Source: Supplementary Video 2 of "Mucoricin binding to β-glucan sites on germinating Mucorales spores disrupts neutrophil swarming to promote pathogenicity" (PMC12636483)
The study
The authors examine how neutrophils respond to Mucorales, the moulds that cause mucormycosis, using infected mice and isolated neutrophils, often with Aspergillus fumigatus for comparison.

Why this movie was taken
It compares neutrophils meeting two different fungi. Neutrophils isolated from mouse bone marrow are filmed live with live, swollen (germinating) spores of A. fumigatus (top row) or Rhizopus delemar (bottom row). Left panels show fluorescence only; right panels add the transmitted-light image. Cyan is Calcofluor White (CFW), a fungal cell wall dye; magenta is DRAQ5, a DNA dye marking nuclei; green is Sytox Green, a nucleic acid dye that enters only cells with a damaged membrane. Imaging was by spinning disk confocal microscopy. The movie opens with a title card. A clock is printed on each row and reads 01:28 at the end; its units are not printed (probably h:min). The matching figure has a 20 µm scale bar; none is visible in the last frame.

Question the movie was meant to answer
How do neutrophils behave around each fungus over time, and do they stay viable?

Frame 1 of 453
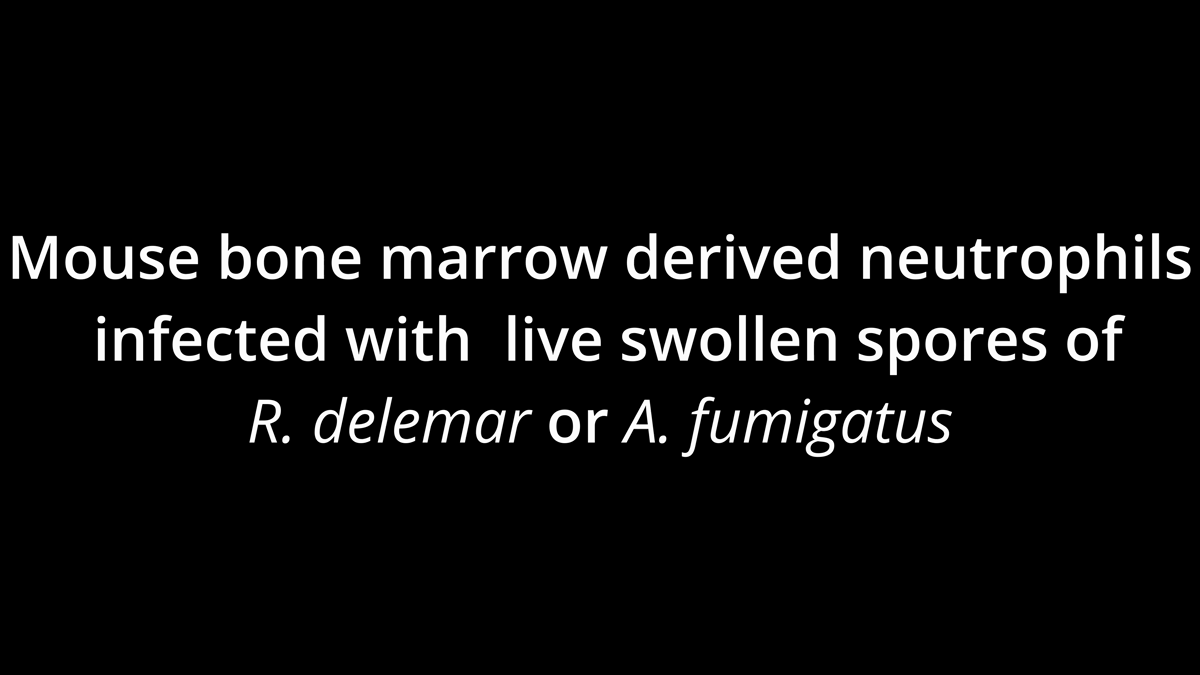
Mouse bone marrow neutrophils are about to meet live, swollen spores of two moulds, *Aspergillus fumigatus* and *Rhizopus delemar*. In other work, neutrophils crawl by actin-driven protrusion toward chemoattractants, including signals such as leukotriene B4 from neighbours that have already found a target. They then engulf spores, or cluster around those too large to swallow, and attack with reactive oxygen and granule proteins. Swelling matters because a spore leaving dormancy remodels its wall, which in *A. fumigatus* sheds its hydrophobin coat and exposes β-glucan to receptors such as Dectin-1. Mucorales walls are richer in chitin and chitosan, and their swollen spores are generally larger, so recognition and uptake could differ.

The dyes separate the players: Calcofluor White marks the fungal wall, DRAQ5 the nuclei, and Sytox Green nucleic acid exposed by membrane damage. Sytox entry would report lost viability but not its route, since necrosis, late apoptosis and NET release can all admit it. The comparison therefore asks whether neutrophils approach, gather on and survive each fungus.

The state of the cells cannot yet be judged, because this opening frame is only a title card naming the neutrophils and the two fungi; starting positions, contacts and viability remain unknown.

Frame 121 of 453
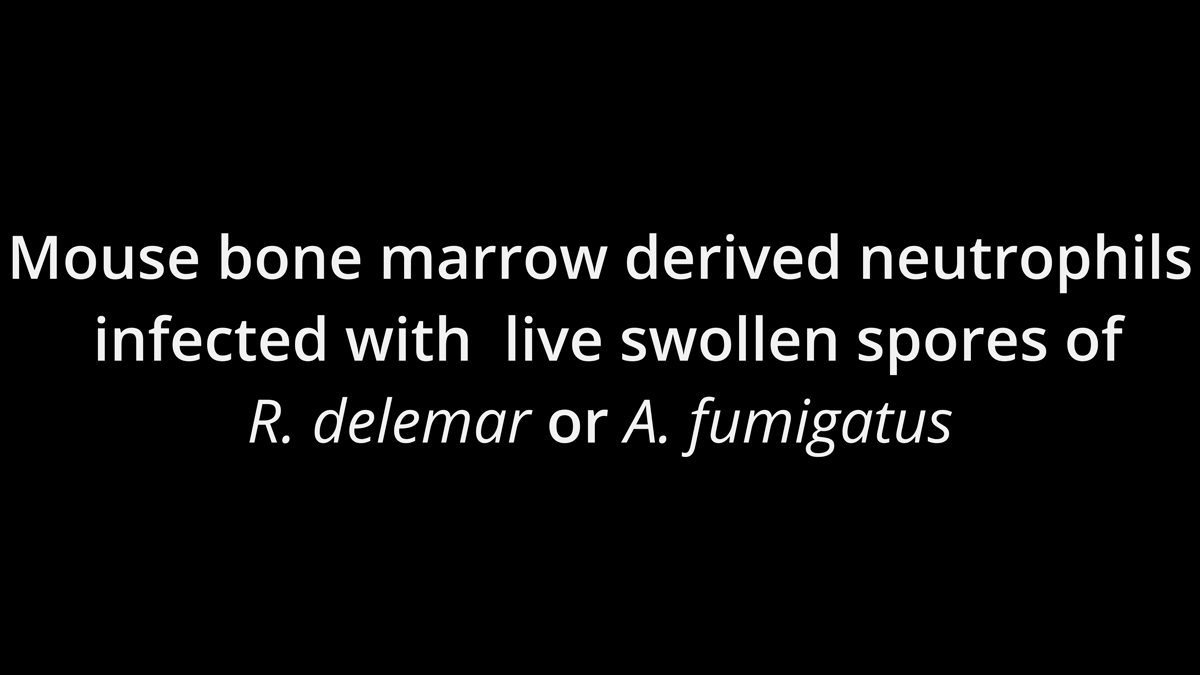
The neutrophils and spores remain out of view: the title card is still showing and has only begun to fade, so this interval holds no evidence about approach, uptake, clustering or membrane damage with either fungus. The 120 frames that have passed are presentation time, not time the cells spent together, so frame number should not be read as length of infection; the clock printed on each row will have to supply that. When the cells appear, the first view will matter as a baseline. Neutrophils already touching spores, or already admitting Sytox Green, would reflect what happened before filming, probably including some damage from isolation, and only changes after that can be credited to the encounter being watched.

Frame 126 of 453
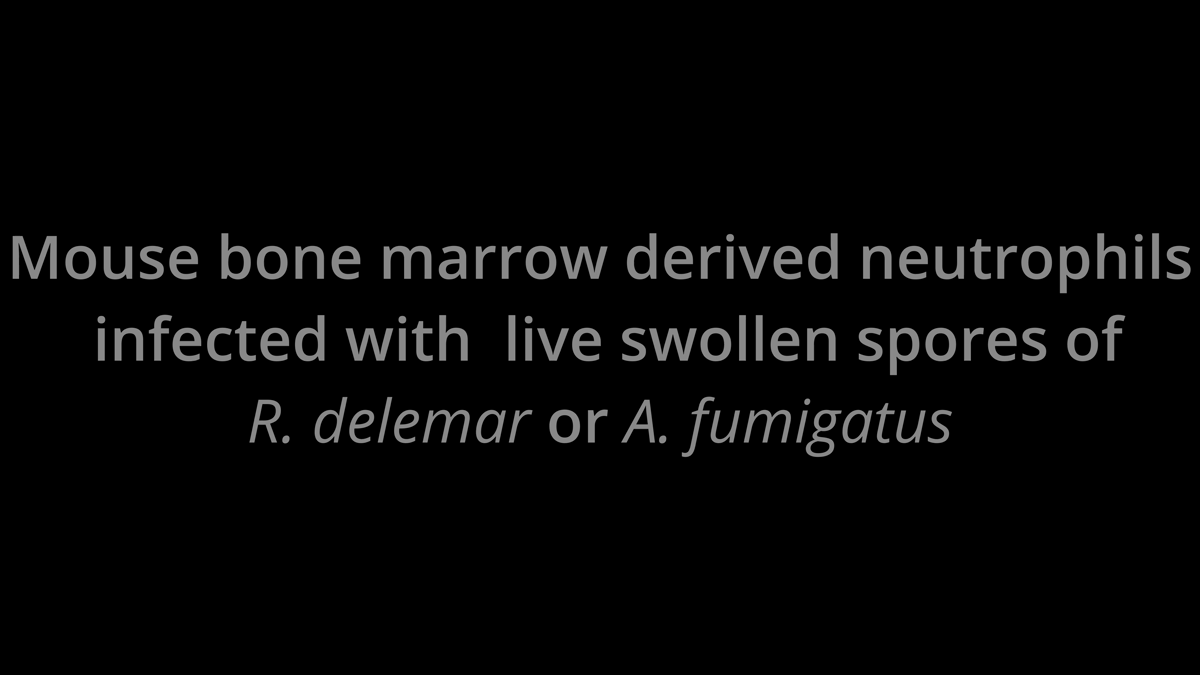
The neutrophils and spores are still not on view; only the title card is fading, so this interval says nothing about how the cells behave or survive with either fungus, and the dimming is an editing transition with no dye signal behind it.

One point is worth settling before the cells appear. The card describes the spores as live as well as swollen, so the fungi are active partners: in other work, swollen spores of both moulds go on to push out germ tubes, and a growing hypha can become too long for one neutrophil to enclose. Any later difference between the two cultures could therefore come from what the neutrophils recognise on the wall, from spore size, or from fungal growth and secreted products during filming. Calcofluor White outlines should help show whether the spores elongate, though they cannot by themselves show whether a fungus is still alive.

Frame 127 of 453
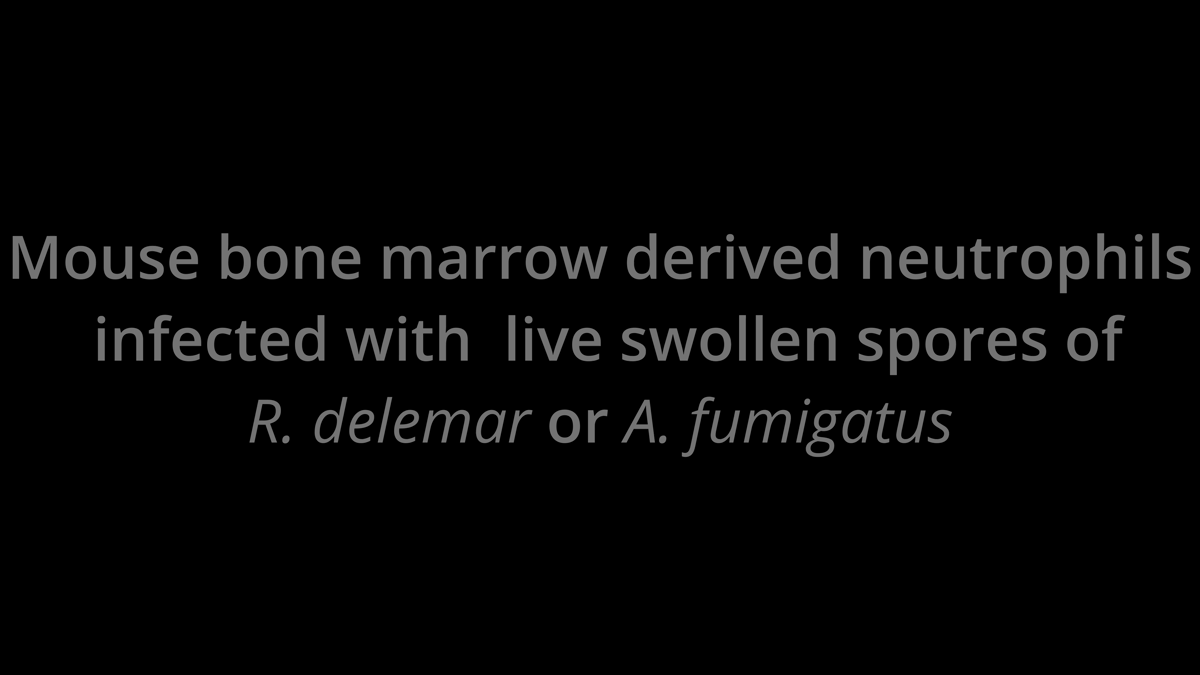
The neutrophils and both fungi are still out of sight; the title card has only dimmed a little further, so nothing about approach, uptake or survival can be read from this interval, and no dye signal has appeared.

One point about the neutrophils themselves will matter once they come into view. Cells taken from bone marrow, rather than from blood or infected lung, usually include a mix of mature and less mature neutrophils, and in other work the younger cells tend to migrate and kill less well. Cell-to-cell differences within one culture could therefore reflect maturity as well as which spore a neutrophil happens to meet. If both rows used the same preparation, which is likely but not stated, that mix should be similar for the two fungi, and a consistent difference between rows would point more toward the fungus.

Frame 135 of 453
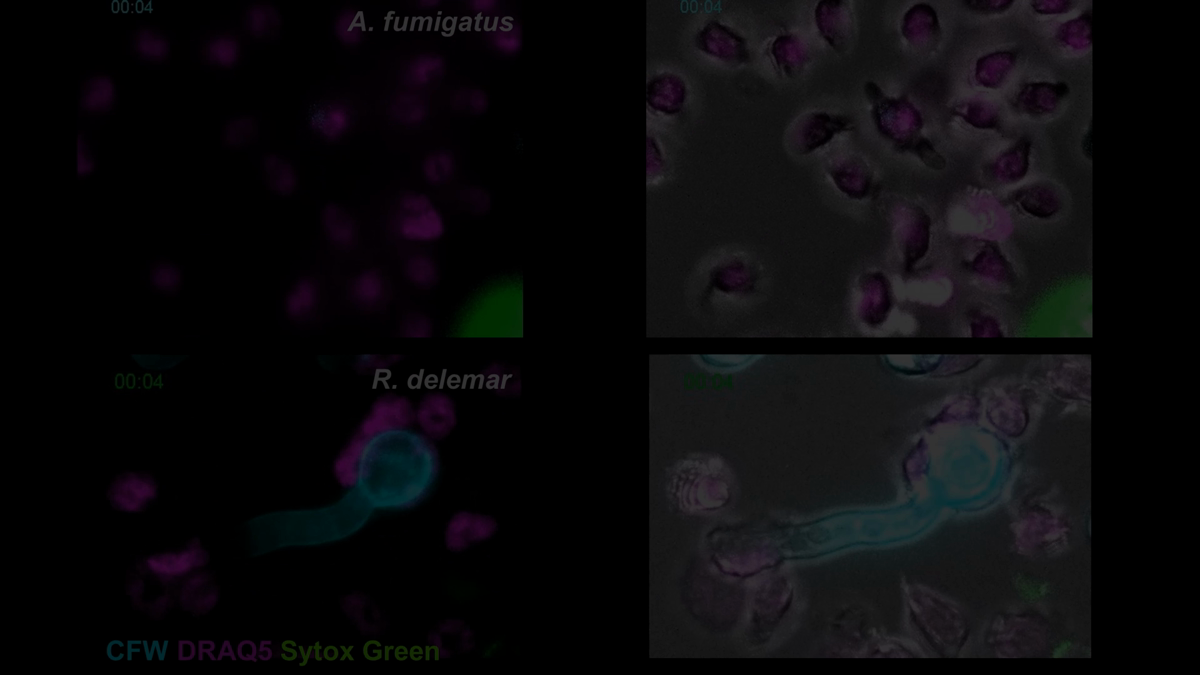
Neutrophils are already engaged with *R. delemar* at 00:04, the first view of the cells. The fungus is past simple swelling: its round spore body, wider than the nuclei beside it, has sent out a germ tube several nuclei long, and more wall-lined fungus just enters the far edge of the field. Neutrophils press against the spore body and gather at the tube's far end, covering parts of a target probably too large for one cell to engulf. Calcofluor White weakens toward the tip, perhaps because that wall is newer, thinner or out of focus.

With *A. fumigatus*, many neutrophils are elongated, as crawling cells are. One already sits on a faint Calcofluor White spot, probably a small spore, from which two smooth rods project on opposite sides; these are probably short germ tubes with little dye, so this fungus too has begun to germinate.

Most neutrophils in both cultures exclude Sytox Green. The exceptions, a large patch at the *A. fumigatus* field's edge and small patches near *R. delemar*, mark nucleic acid exposed before this view, so they belong to the baseline. The fade-in prevents comparing dye brightness over time yet.

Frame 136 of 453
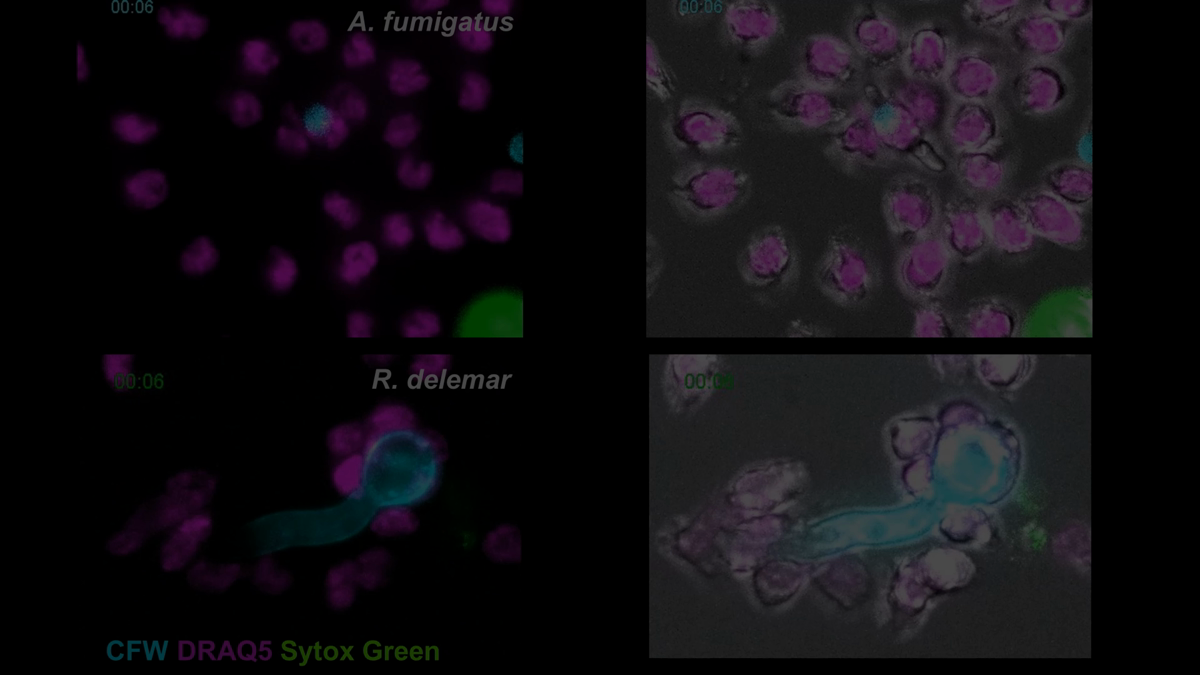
Neutrophils are massing on the *R. delemar* germling: between 00:04 and 00:06 nuclei collect on several sides of the spore body, and the group at the germ tube's tip grows into a cluster of several cells. Such fast gathering fits directed crawling, perhaps amplified by leukotriene B4 relay, though neither signal is visible here. The tube's length looks unchanged. The granular Sytox Green material now lies beside the spore, probably displaced debris, and the clustered neutrophils still exclude the dye.

Around *A. fumigatus*, neutrophils have also rearranged, and the small Calcofluor White-bright spore now sits among about three nuclei. Better focus may explain part of its brightening, and uptake cannot be separated from contact. The smooth rods flanking it keep their places as neighbours move, which supports their being poorly labelled germ tubes and not neutrophil protrusions. The edge Sytox patch persists, with no clear new membrane damage.

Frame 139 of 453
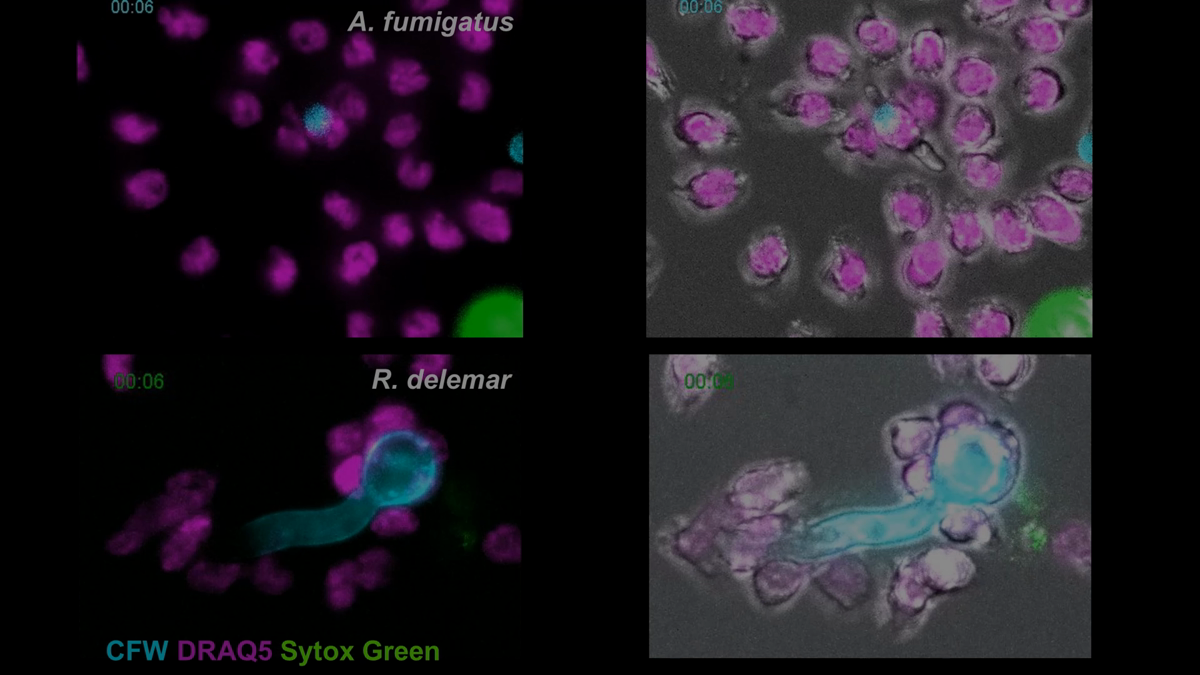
The neutrophils and both fungi have not advanced: the clock still reads 00:06 and every cell holds its place, so the overall brightening is the fade-in finishing, not dye uptake or new wall growth.

The clearer view does sharpen the baseline. Many nuclei around *A. fumigatus* look lobed or ring-like, as expected of mouse neutrophils, and stay compact without Sytox Green, so these cells have not visibly decondensed their chromatin. A second Calcofluor White-bright spore sits at that field's edge. Most neutrophils there remain scattered, with only a few at the central spore, whereas those around *R. delemar* are flattened against the spore body and packed near the tube tip. Such flattening suggests adhesion and attempted spreading over a target too wide to swallow. The Sytox patch near *A. fumigatus* is several nuclei wide and smooth, so it may be spread chromatin or a clump of dead cells rather than one intact nucleus.

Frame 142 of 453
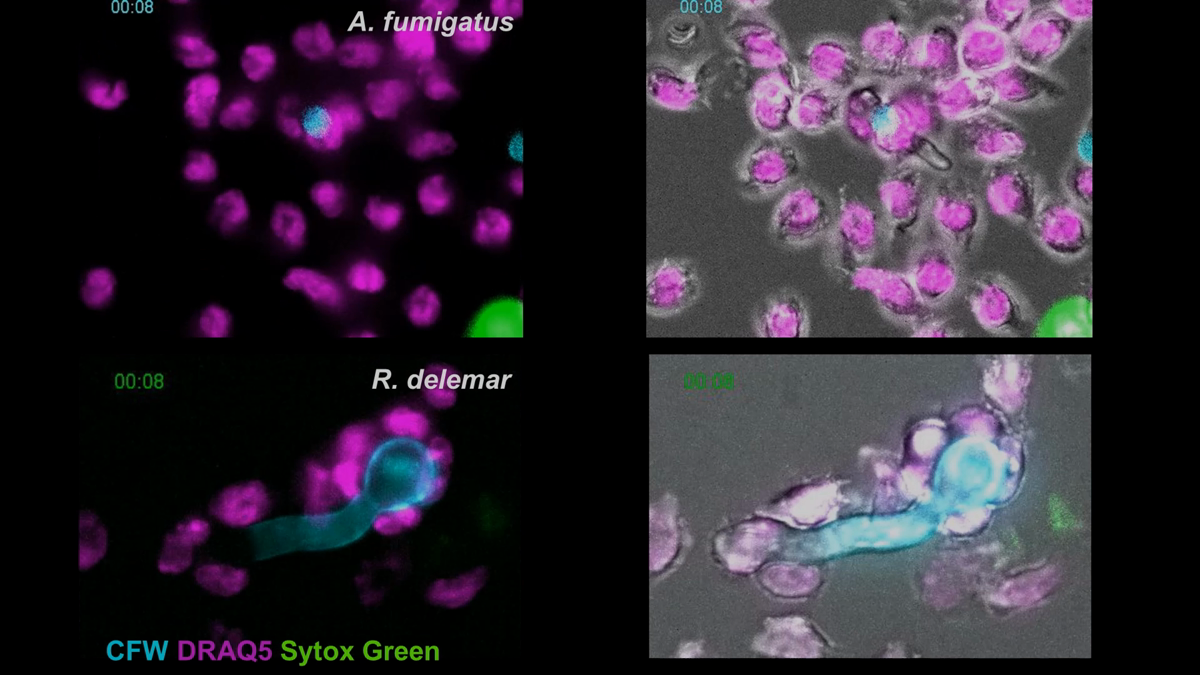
Neutrophils keep redistributing over the *R. delemar* germling rather than settling where they first touched it. By 00:08 the crowd at the germ tube tip has thinned to a few cells, while more nuclei press against the spore body and the adjoining stretch of tube. Some may have crawled along the tube, but the jump between time points is too large to trace individuals. So most of the earlier gathering at the tip was not lasting recruitment, although one cell still caps it. The tube shows no clear lengthening.

Around *A. fumigatus*, nearly all free neutrophils have moved and the area near the spore is more crowded, yet a small group stays on it. One of these cells now appears to cover the shorter germ tube, while the other tube still projects uncovered. Probably adhesion holds these cells while their neighbours keep searching.

No neutrophil in either culture newly admits Sytox Green, so contact has not yet visibly cost them membrane integrity; the loose Sytox material near *R. delemar* has only shifted, as drifting debris would.

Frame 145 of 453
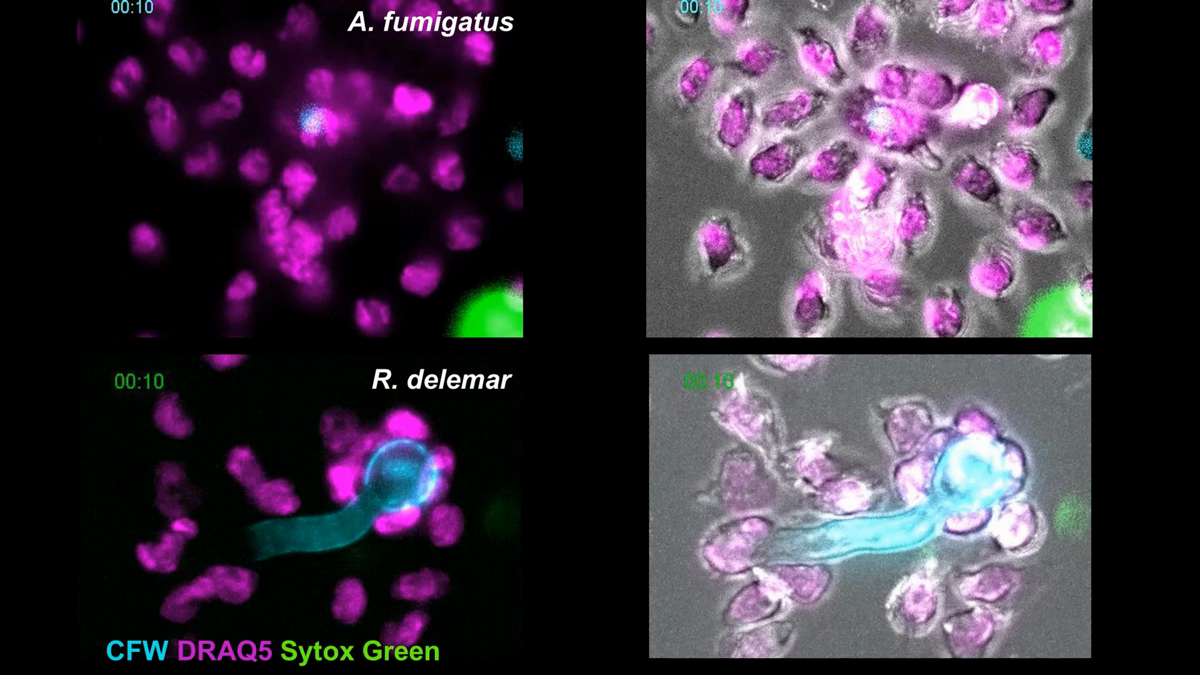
Neutrophils around *A. fumigatus* are now gathering with one another as well as on the spore. By 00:10 several cells have packed into a clump beside the central group, their lobed nuclei crowded together and their edges ruffled. No Calcofluor White signal lies within the clump, so it may be a brief swarm-like aggregate, a group around a target out of focus, or a clump that drifted in. Haze around the central spore suggests neutrophils stacked above or below it, and its projecting germ tube looks more covered at the base.

On *R. delemar*, neutrophils hold two parts of the germling: a close collar around the spore body, and one cell capping the tube tip with another pressed to the flank beside it. The tube between is mostly free of attached cells, and more free neutrophils have entered the field. Steady adhesion at both ends suggests that neither site is being abandoned. The tube has not visibly lengthened.

The clumped and attached cells still exclude Sytox Green. The edge patch near *A. fumigatus* shows slightly more of itself, through spreading or drift into view.

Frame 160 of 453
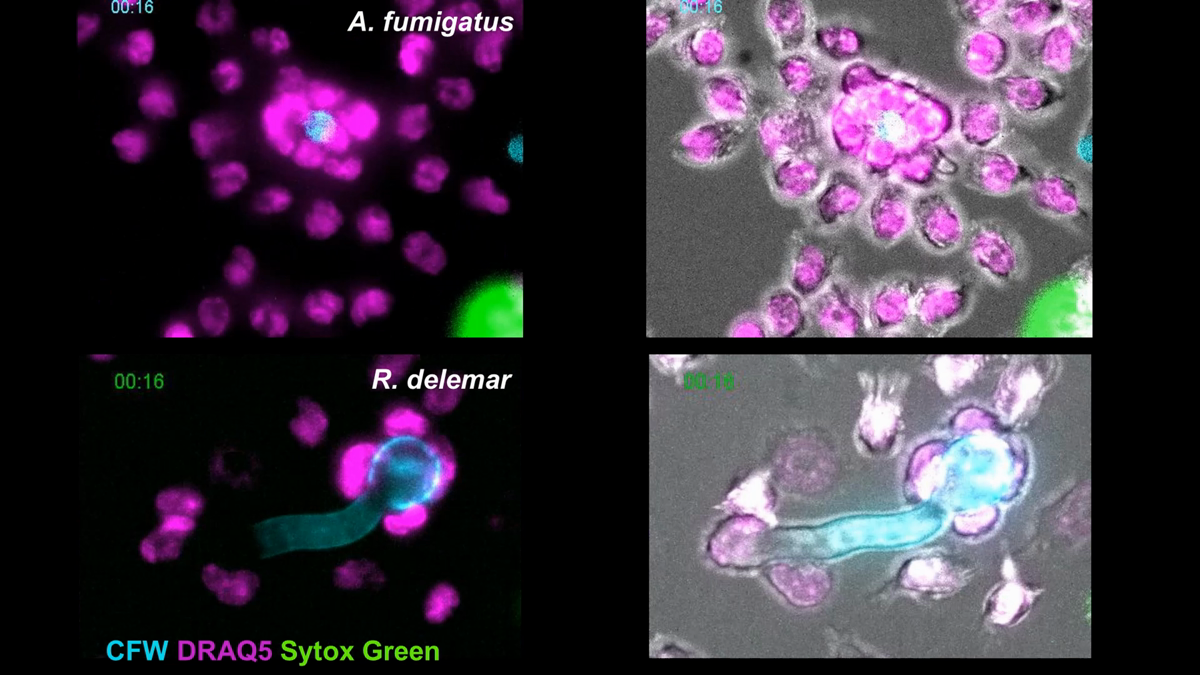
Neutrophils are now building a tight cluster on the *A. fumigatus* spore: the few nuclei there at 00:10 become a closed ring of roughly eight to ten by 00:16. Their outer edges merge into a smooth boundary, with only a short piece of germ tube projecting. The separate clump had gone by 00:12, as the spore cluster began to grow, so it was transient. Its cells may have joined the cluster, perhaps drawn by leukotriene B4 relay, but the jumps prevent tracing them.

Around *R. delemar*, a smaller collar remains on the spore body while free neutrophils thin out. One cell still caps the tube tip and another lies along the nearby tube, so these neutrophils stay put while their neighbours wander. The tube has not clearly lengthened, though the cap obscures its end.

One nearby neutrophil has a faint, ring-like nucleus, probably out of focus, though early chromatin loosening is possible. Neither it nor the attached cells admit Sytox Green, so neither fungus has yet visibly cost these neutrophils membrane integrity.

